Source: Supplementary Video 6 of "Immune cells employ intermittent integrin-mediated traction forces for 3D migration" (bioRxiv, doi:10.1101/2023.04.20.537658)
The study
The authors embed human immune cells, mainly the natural killer cell line NK92, in reconstituted 3D collagen gels or human amniotic membrane tissue, and measure how the cells migrate and what forces they exert on the surrounding matrix.

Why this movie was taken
It is a long-term, low-magnification recording of many NK92 cells in a 1 mm thick collagen gel (1.2 mg/ml). The caption states no drug or antibody treatment, and no fluorescent marker is mentioned. It is a single greyscale panel. Each frame is a minimum intensity projection of an image stack 1 mm high with planes 10 µm apart, so cells at all depths appear together, dark on a light background, and cells that overlap in the image may lie at different depths. Stacks were taken every 15 s for 24 h; 1 s of video corresponds to 8 min. The caption gives no scale bar, and no clock or labels are visible in the frames supplied.

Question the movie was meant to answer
What do individual NK92 cells in the collagen gel do, in position and shape, over the course of a day?

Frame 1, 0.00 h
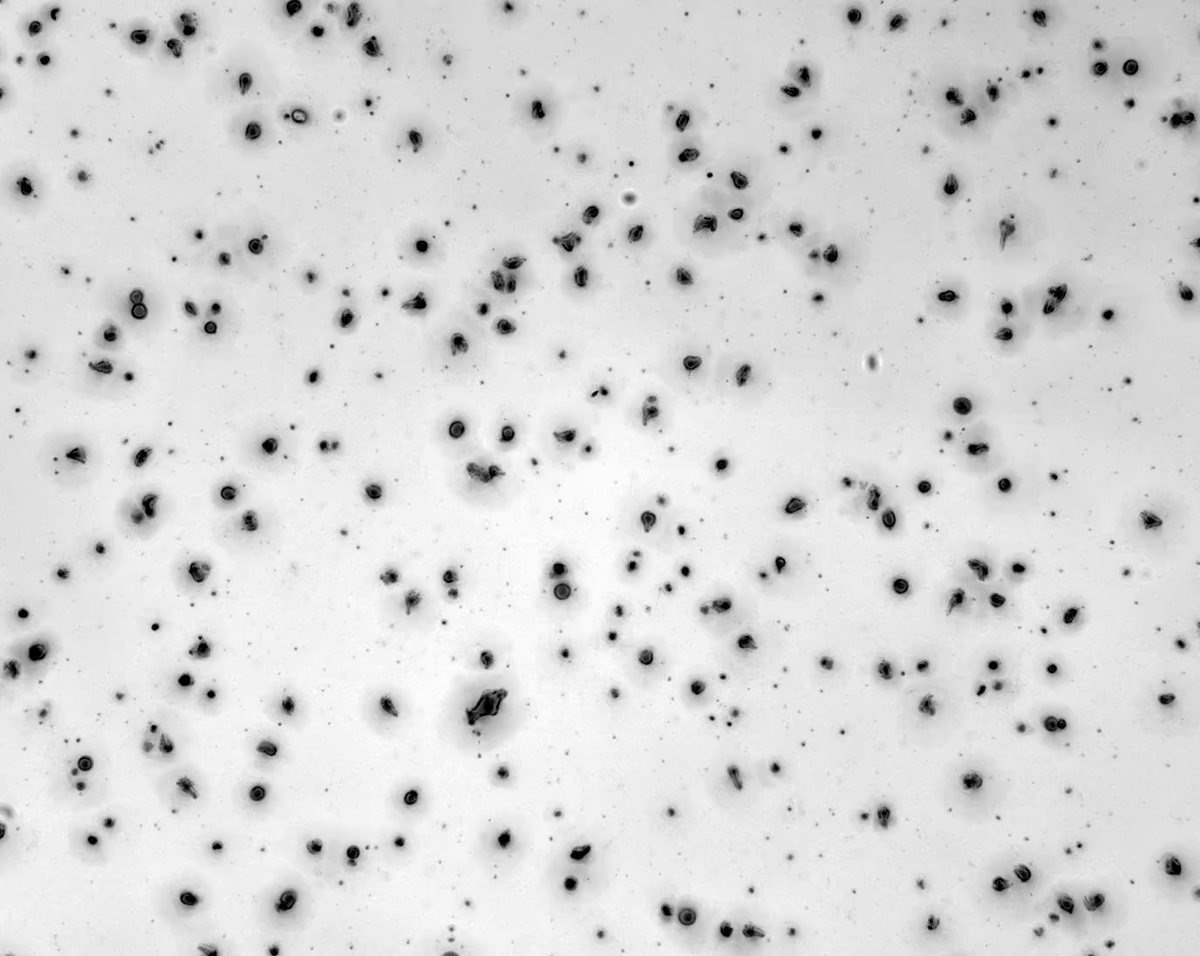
NK92 cells, a human natural killer lymphoma line, are suspended here in a mesh of collagen I-like fibres too fine to see at this magnification, a stand-in for the connective tissue that killer cells must search for targets. In other 3D studies, lymphocytes move through such networks in an amoeboid way: actin polymerisation pushes the front out, myosin II contracts the cortex and rear, and the cell squeezes its nucleus through pores, usually with only weak, short-lived adhesion. Whether NK92 cells merely slip through or also grip and pull on fibres cannot be judged from one image. The recording will test how far each cell travels, how steadily, and how its shape changes over a day.

At the start the population is dispersed and mixed in state. Some cells are smooth and round, as expected of resting, unpolarised, dividing or dying cells. Many others are already pear-shaped, bent or drawn into a tapering end, suggesting a polarised front and rear, though motion is not yet shown. Close pairs may be touching, or lie at different depths in the projection. The much smaller compact bodies are probably dead cells and fragments, and the single large, angular body is probably a cell clump or debris.

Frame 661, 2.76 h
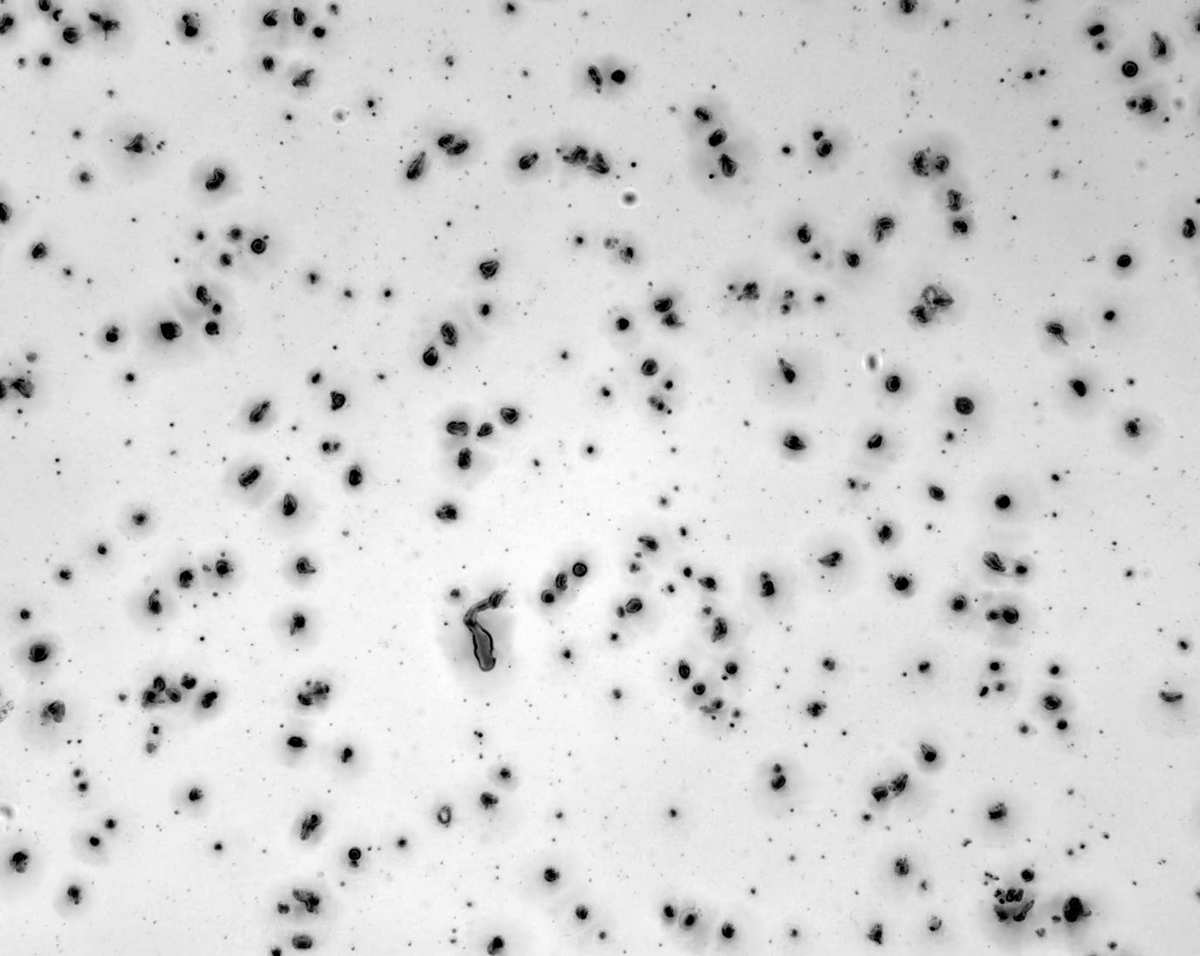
Much of the NK92 population is actively migrating, and some of it is dividing. Larger cells that were pear-shaped or bent reappear elsewhere as bent, tapered or oval forms: in half an hour roughly 60% of the bodies that can be followed shift by more than a cell width, and the movers typically cover two to three widths. The small compact bodies hold position, so the gel is not carrying the cells along, and those bodies are likely dead cells, fragments or debris. Such frequent reshaping fits amoeboid cycles of actin-driven protrusion and myosin contraction, though neither molecule is imaged.

Several smooth, round cells barely move, and for some the rounding is mitotic. In the lower left, a round cell fixed since the start pinches into two lobes at 1.7 h; two bodies, each about half its projected area, part at 2.05 h and migrate off. One of two adjoining round cells near the centre pinches in the same way at 0.75 h. Migrating cells gather beside the other from about 1.5 h, perhaps through adhesion, although depth overlap is possible.

The large angular body was not inert debris: it rounds up, then shifts about three NK92 widths between 1.6 and 2.8 h while stretching into a long, bent form. It is probably an unusually large living cell or a cohesive, contractile cluster.

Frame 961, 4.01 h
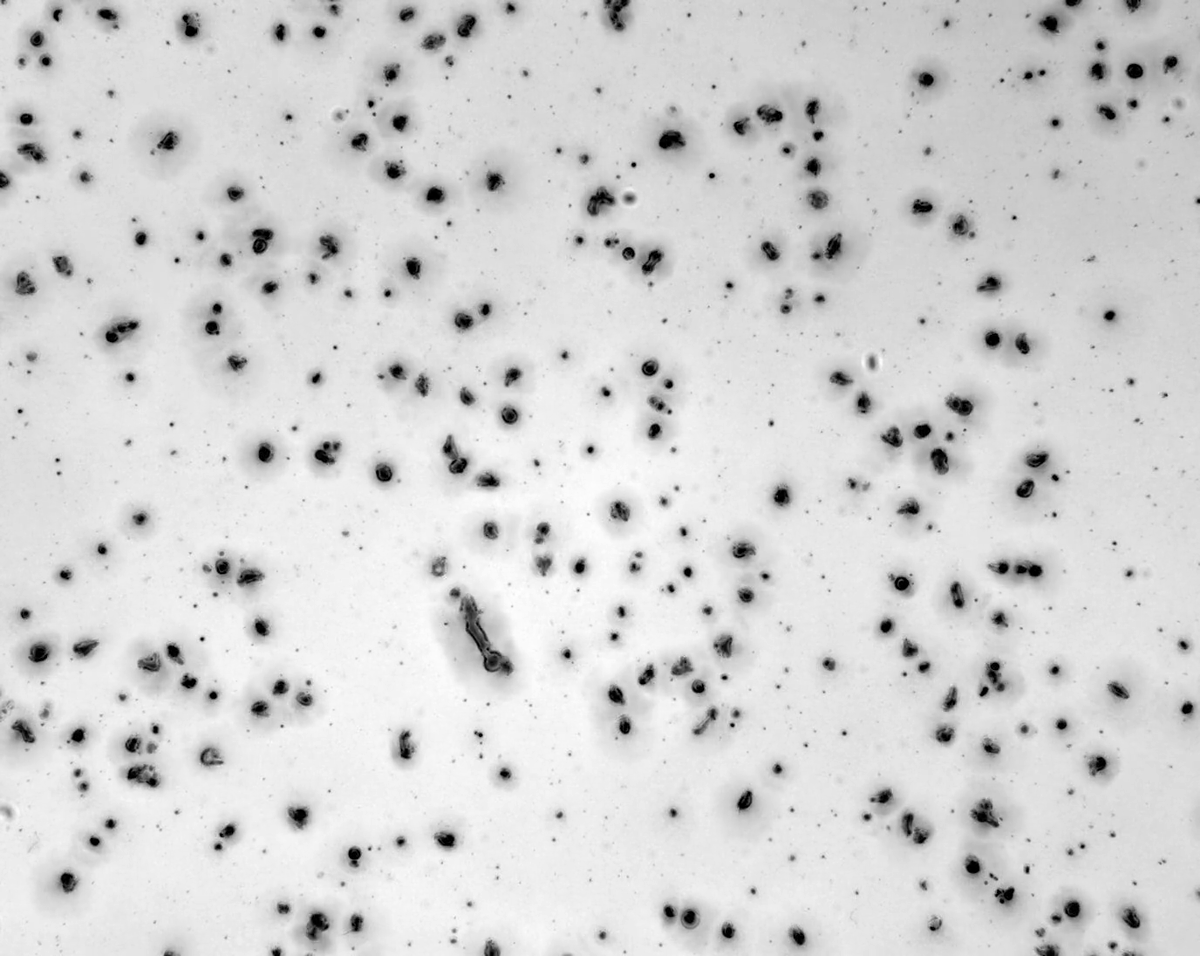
NK92 motility is a switchable state. In the right half of the gel, one round, isolated cell holds position until about 3 h, becomes oval and then elongated with a waist by about 3.4 h, stays a single cell, and by 4 h has begun to creep away. It has broken its symmetry, probably by separating actin-rich front from contractile rear.

Other round cells become motile by dividing. One in the right half and one toward the upper left pinch into two lobes near 2.9 and 3.1 h; in each case two smaller bodies separate at 3.3–3.5 h and crawl off. Mitotic rounding followed by cytokinesis fits, although chromosomes are not visible. Still other round cells stay put while motile neighbours pass them, so a shared loss of traction in the gel is unlikely.

Contacts between cells look mostly brief. The companions beside the central round cell have dispersed while it remained, which weakens my earlier suggestion of lasting adhesion. A crowded group near the lower right also loosens by 4 h. One cell draws out a slender process at about 3.6 h that is soon gone, either a protrusion or a trailing tail.

The large body unbends, shortens and thickens near 3.8 h, then lengthens again with little net travel in this interval.

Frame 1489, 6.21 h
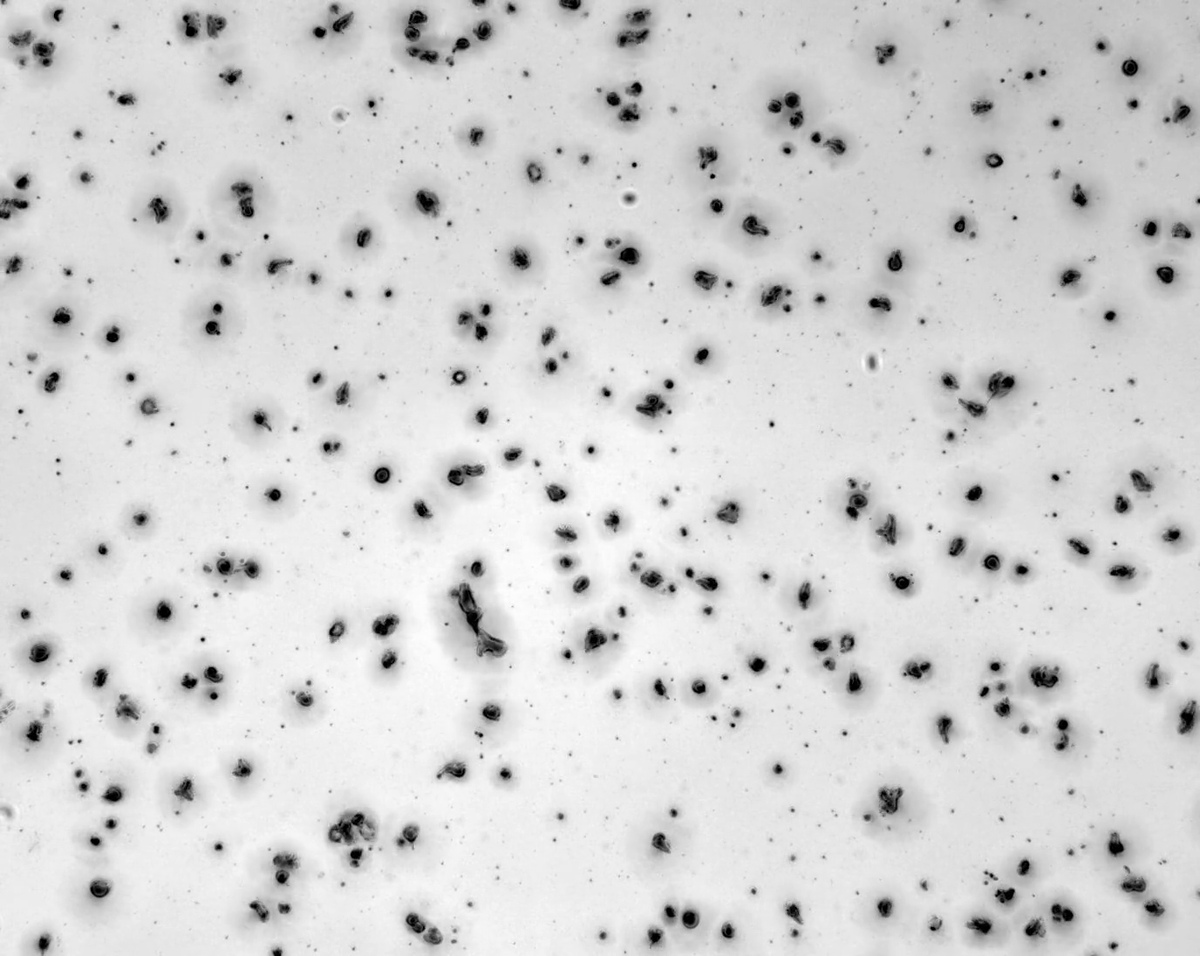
NK92 migration continues without flagging, and the round, immobile state often ends in division. Motile cells are thoroughly redistributed and keep switching between rounded, bent and tapered shapes. Of about twenty cells already fixed at 4 h, some seven leave their places by 6.2 h. At three sites in the upper and middle gel, a round cell pinches into two lobes at 5.1–5.2 h without a newcomer arriving, and about half an hour later two smaller bodies separate and migrate off. Mitotic rounding and cytokinesis fit this sequence. Other round cells, including one in the right half, remain in place for all 2.2 h, so they may be resting, trapped or dying. I see no common direction of travel, as expected of searching without a strong guiding gradient.

Moving cells repeatedly come alongside a fixed group of small bodies right of centre, then leave it unchanged in place. This could be passing contact or depth overlap; nothing shows capture or killing. Larger gatherings also form, including a compact knot near the lower left by 6.2 h. NK92 cells often clump in culture, but adhesion is untested here.

The large body shortens by about 4.4 h, stays compact until 5.1 h, then re-extends, ending with two lobes and a narrow waist. Repeated contraction and re-extension supports a living, contractile structure. The waist alone does not indicate division.

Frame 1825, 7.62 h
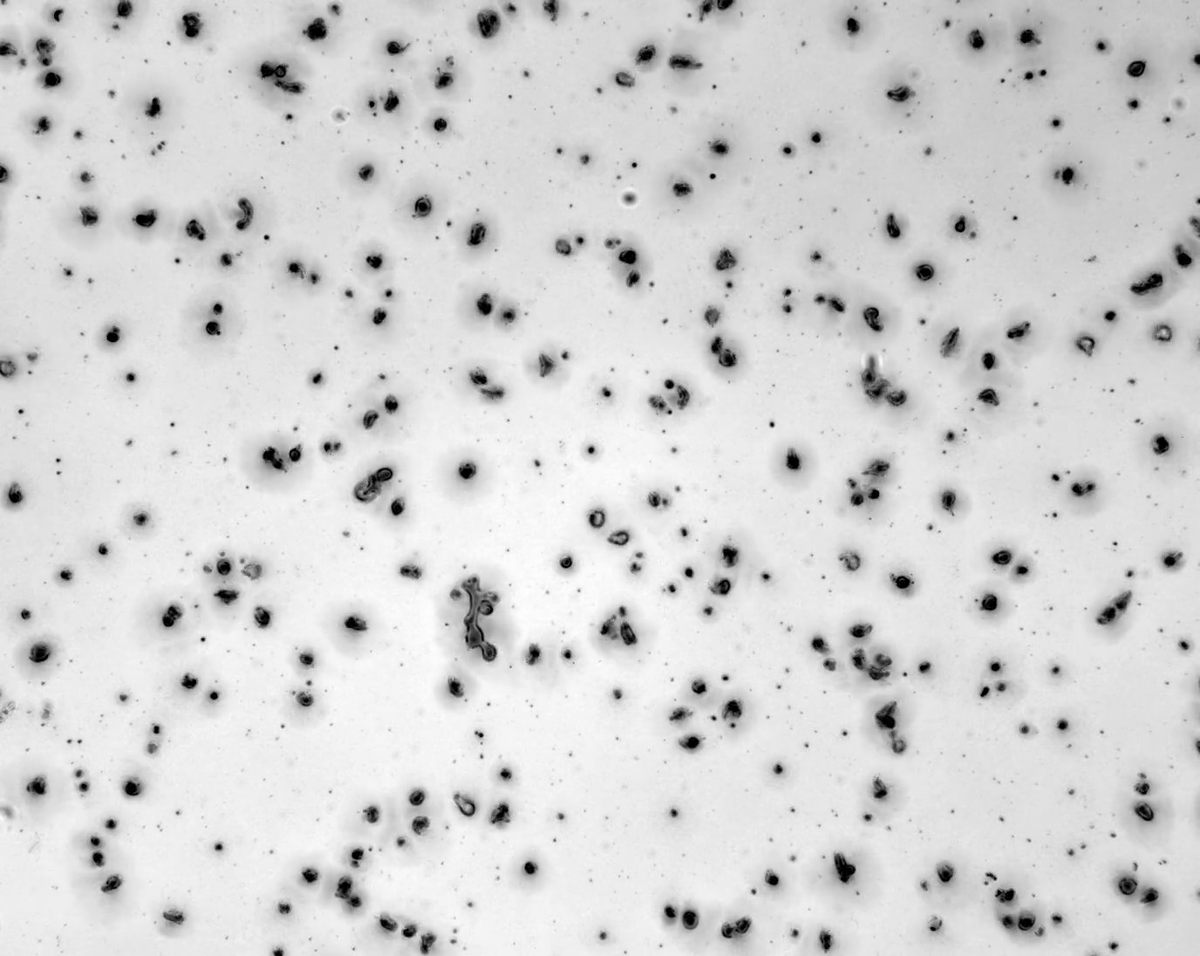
NK92 cells keep exploring the gel, and their gatherings prove to be temporary. The compact knot near the lower left has loosened by about 6.5 h and its members scatter, so any cohesion there was weak enough for migration to break. At the fixed group right of centre, one larger cell lies alongside until about 6.5 h and moves off below; another comes down past the group by 7.15 h. The two small bodies remain, so these look like separate brief visits rather than capture.

Round cells differ in fate. One right of centre pinches into two lobes at 7.0 h without a newcomer and has become two touching cells that begin to part by 7.6 h, probably a division. A long-fixed one near the upper right is brushed by a passing neighbour at about 7.2 h and afterwards carries a short tapering process while its body stays in place. It may be starting to polarise, or the contact may have drawn out a tether.

The large body's waist has not led to separation. The body shortens around 6.7 h, then grows side lobes and is branched by 7.6 h, still in place. Competing protrusions, or several adherent cells pulling in different directions, could explain reshaping without net travel; the outline cannot tell these apart.

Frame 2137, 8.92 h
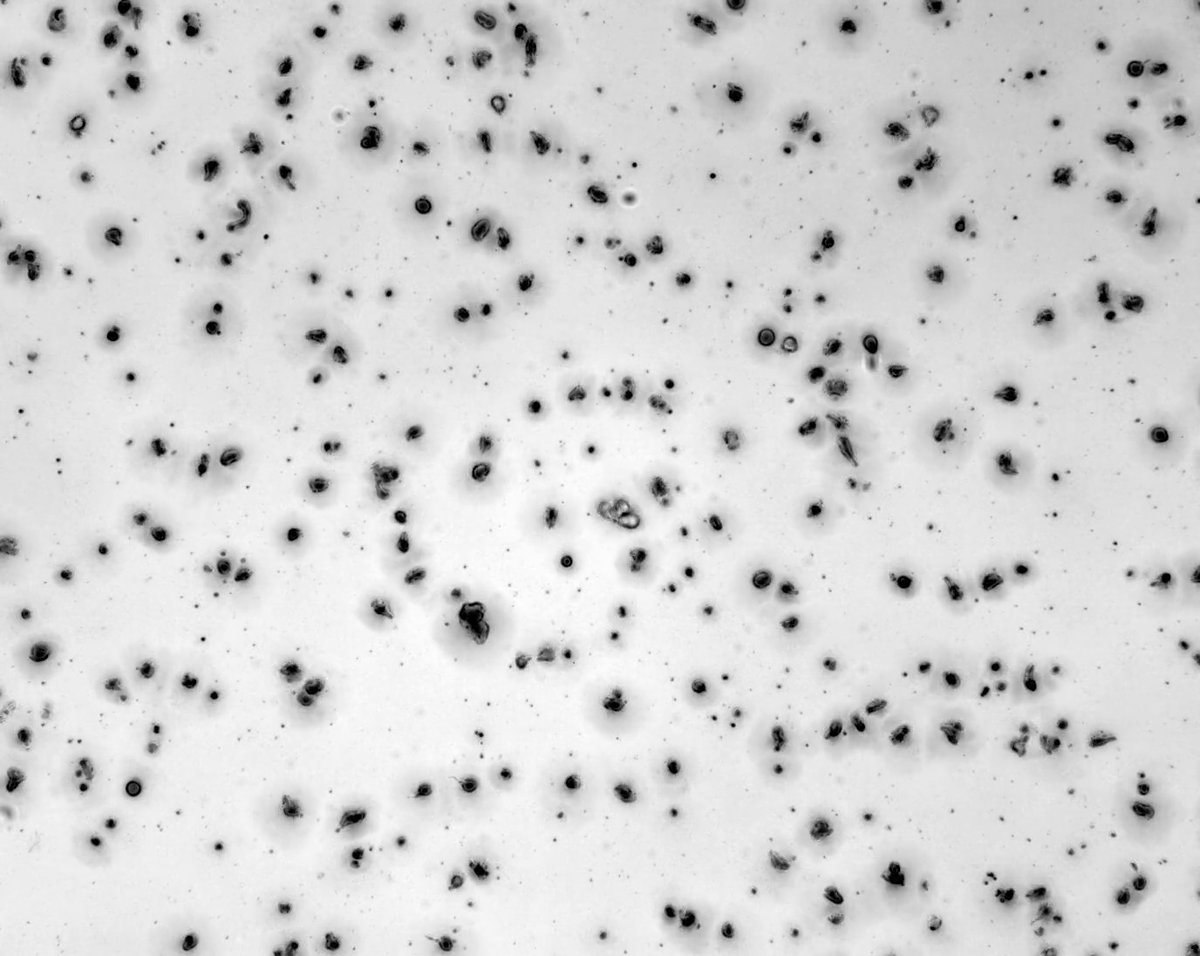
NK92 cells are still migrating, remixing and dividing almost nine hours in, with no sign that motility is running down. Three cells, one toward the left and two in the lower right, pinch into two lobes at about 7.6, 7.85 and 8.5 h, and each pair of daughters has separated 25–35 min later.

A few pale-centred cells right of centre pair up around 8 h, and by 8.5 h a cluster forms there. What appears to be the same group, now at least three cells, then shifts back toward the centre and is still together at 8.9 h. If these cells share one depth, they are probably cohering and moving together, unlike the briefer gatherings seen before.

A non-migratory state also holds. The round cell near the upper right keeps its place and its process, which thins and lengthens by 8.4–8.9 h while the body stays round. This looks more like a tether or failed protrusion than the start of migration. Another fixed round cell in the right half has a neighbour until 8.7 h and is alone again by 8.9 h, with neither visibly damaged.

The large body retracts its branches in steps: T-shaped at 8.05 h, lobed and shorter by 8.5 h, then compact. Shape recovery fits contraction, probably by actomyosin, within one giant cell or across a cohesive cluster.

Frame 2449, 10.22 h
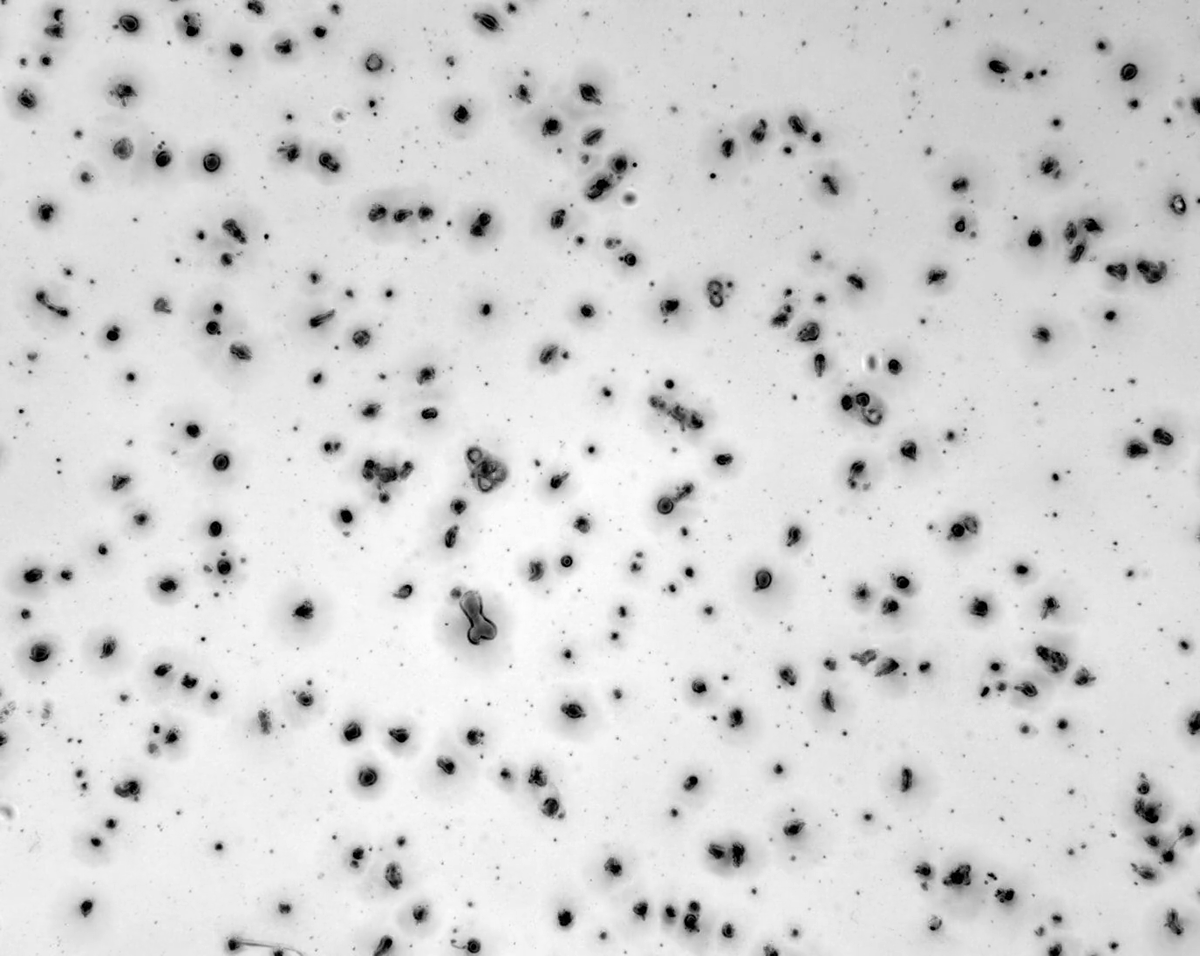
The pale-centred group now gives the strongest evidence for NK92 cohesion. At least three cells travel together from the centre toward the left, above the large body. They fan into a three-armed shape by 9.14 h, rearrange repeatedly, and are compact again at 10.2 h. Staying in company through such reshaping is hard to explain by depth overlap alone, so these cells are probably adhering while each still moves.

A pale-centred cell also divides. Right of centre, a ring-like cell stays round and nearly still from 9.35 to 9.8 h, turns oval, and is two smaller, touching rings at 9.9 h. A darker neighbour that arrived at 9.8 h is still separately visible beside the pair at 10.0 h, so it did not supply the second ring. Mitotic rounding followed by cytokinesis fits, although chromosomes are not visible. The daughters remain in contact as they move off by 10.2 h, so sister cells staying together may be one source of cohering groups.

The large body lengthens by 9.14 h, shortens near 10 h, then becomes waisted again, still without separating or travelling.

